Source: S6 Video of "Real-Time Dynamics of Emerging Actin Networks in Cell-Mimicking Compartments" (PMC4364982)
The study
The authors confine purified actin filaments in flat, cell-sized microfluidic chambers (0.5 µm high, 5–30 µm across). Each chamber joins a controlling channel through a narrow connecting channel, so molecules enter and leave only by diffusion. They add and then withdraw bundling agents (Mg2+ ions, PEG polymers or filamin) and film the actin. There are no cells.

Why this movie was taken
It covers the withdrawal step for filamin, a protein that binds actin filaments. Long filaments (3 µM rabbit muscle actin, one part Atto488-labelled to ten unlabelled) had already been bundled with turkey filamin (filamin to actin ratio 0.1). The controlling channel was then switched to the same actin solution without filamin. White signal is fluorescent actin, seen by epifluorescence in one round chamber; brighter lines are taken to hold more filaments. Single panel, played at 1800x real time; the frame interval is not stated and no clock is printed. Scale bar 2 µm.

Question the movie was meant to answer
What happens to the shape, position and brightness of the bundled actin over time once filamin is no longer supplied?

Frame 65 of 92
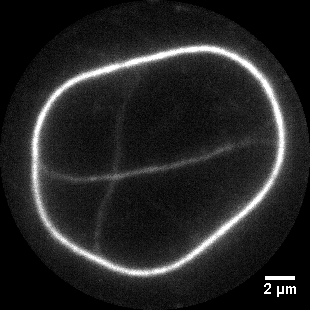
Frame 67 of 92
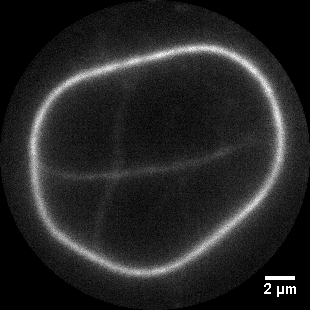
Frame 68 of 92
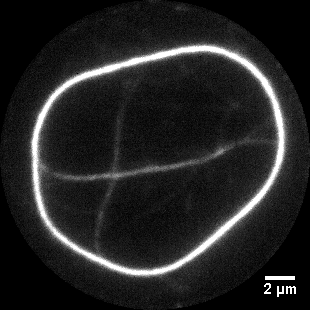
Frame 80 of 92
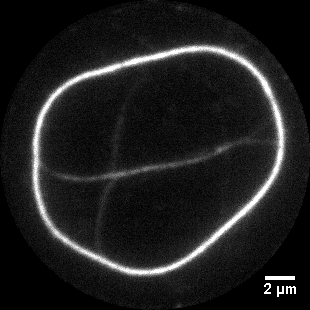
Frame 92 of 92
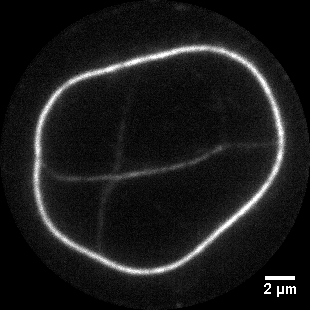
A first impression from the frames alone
The ring shows a persistent notch and offset bright segments, as if made of spliced or twisted sub-bundles. Seen: as saturation recedes, the upper side of the ring stops looking like a uniform band. A small dim notch with brighter, slightly offset segments on either side lies at nearly the same place in frames 68, 71, 73, 79-81, 86, 89 and 92. It is first hinted at in frame 63. Earlier saturation would have hidden it. Inference: the ring may consist of several bundles that overlap or wind around each other at a shallow angle, with a splice near the strand junction. Filaments longer than the distance between bridges could hold such a braid together by friction and entanglement, helping the ring survive filamin withdrawal. The alternative is that sub-bundles are starting to separate there as bridges are lost.

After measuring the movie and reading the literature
Actin ring dims locally at fixed spots
In one bundled-actin ring filmed long after its cross-linking protein was withdrawn, four half-micrometre spots, including the notch first noticed, end 16–20% dimmer than the ring beside them; two clearly appear late in the film, and none shows the sideways step expected of a splice.

What cannot be tested comes first. No second filamin ring under withdrawal, filamin-kept control or unexposed control exists here, so this is one ring and its cause is open.

Filamin-bundled actin forms a closed ring that the authors call intact after 12 hours without filamin. The first reader saw a notch with offset bright segments and suggested a splice or braid hidden earlier by saturation.

The notch is real. Its integrated signal, relative to the ring beside it, is 0.99 in frames 41-50, 0.87 in 61-66 and 0.84 in 85-92; ordinary positions late give 1.008 with SD 0.049. Odd and even frames agree.

It is not alone. Of five late minima, chosen after looking, four end at 0.80-0.84; the fifth is weak and recovers.

Two of the four, at top right and upper left, clearly appear late. In frame 67, unsaturated though defocused, they read 1.02 and 0.97 where the late dips should give 0.86, and they deepen three times faster than ring scatter through frames 68-92. The upper-left one had read 0.93-0.96 in several earlier windows. The third, on the right, is absent in unsaturated frames 23-34 but present by 61-75. The reader's own notch is equivocal: 0.91-0.92 in frames 14-22, then 0.99 in 23-34. For these last two, change after frame 68 is within scatter.

Expected signs of a splice are weak. The crest step at the notch is about 8 nm, at the 83rd percentile of the ring, and width is unchanged. Against this, the right-hand site reaches the 92nd-94th percentile, the upper-left one is 7% wider, and some frames look oblique. A splice at the reader's notch is unlikely but not excluded. Truly separating bundles, in the magnesium movie, widen and fray.

I conclude that labelled actin is lost locally, late, at two or more fixed sites. That filaments broke or depolymerised is inference. Fluorophore-driven severing is known in vitro; filamin loss is equally untested, and the other filamin-withdrawal movie shows no visible thinning. Halo signal 6-7% low beside three sites leaves room for minor shading.

The assembly movie shows uneven rings built from merging bundles; nine of ten dips there are near-static.

The paper does not report this; no figure viewed shows filamin withdrawal. Discrete thinning is known in stress fibres, and braids are described theoretically. Unsaturated raw data, more rings and light controls would decide.

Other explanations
1. Pre-existing splice, twist or braid revealed by falling brightness (about 0.25 for the reader's notch, lower for 571 and 420). For: filamin rings form from several merging bundles (paper text; S3); oblique look; early ratio 0.91-0.92 at 481 in frames 14-22. Against: no significant crest step at 481, 420 or 571 (83rd, 2nd, 60th percentile); width at 481 6.9 v 6.8 px; an overlap should be brighter. Mixed: crest step at 656 is 0.16 px, 92nd-94th percentile. Autocorrelation peak only 0.18, so no clear periodic twist.
2. Sub-bundles separating (about 0.05). For: 420 is 7% wider. Against: integrated signal falls too, no fork; S4 separation looks like fraying.
3. Saturation unmasking alone (about 0.15). For: heavy clipping in frames 1-12 and 35-60; for 481 and 656 the 68-75 values (0.897, 0.901) are close to the clipping prediction (0.878, 0.871). Against: 571 and 420.
4. Camera-fixed dust (about 0.03). For: halo 0-7% dim. Against: dips deepen with time. The 1-2 px field shift makes co-motion a weak test.
5. Local tilt out of focus (about 0.05). Against: integrated signal falls; chamber 0.5 um high.
6. Noise (below 0.01): odd/even r = 0.94.

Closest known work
Nearest: PMC11957145 (opened, passages): excited fluorophores on labelled actin make ROS that sever filaments and disassemble networks; same plausible cause, but no filamin ring and no discrete sites. PMC3749209 (opened, passages): discrete 2-5 um thinning sites in stress fibres; similar look, but in cells, lengthening in under a minute, with repair. PMC8271738 (opened, passages): theory of braid defects in cross-linked bundles, nearest to the reader's idea. PMC8319318 (opened, passages): anillin actin rings constrict; here traced perimeter falls only about 1%, confounded by changing width. PMC8050101 (abstract only): bundled actin rings in vesicles. PMC4364982 (source, opened): rings from merging bundles, called intact. What is left as new: only the discrete dim sites in one motor-free filamin ring after withdrawal.

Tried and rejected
Early unwraps failed because the tracer jumped to the scale bar and label; numbers come from the masked retrace, except the per-frame notch coordinates in a check, which agree with it. The apparent late image shift in a check was that error. Crest offset at the notch: not significant. Twist periodicity: none clear. Junction origin: junctions look bright by eye. Total signal decline: not separable from bleaching. The clipping model uses one blur and gain for the whole ring and is approximate. The S3 contour takes a side path at lower right, so its dip count is rough; one S3 dip deepened (0.83 to 0.74) without withdrawal.

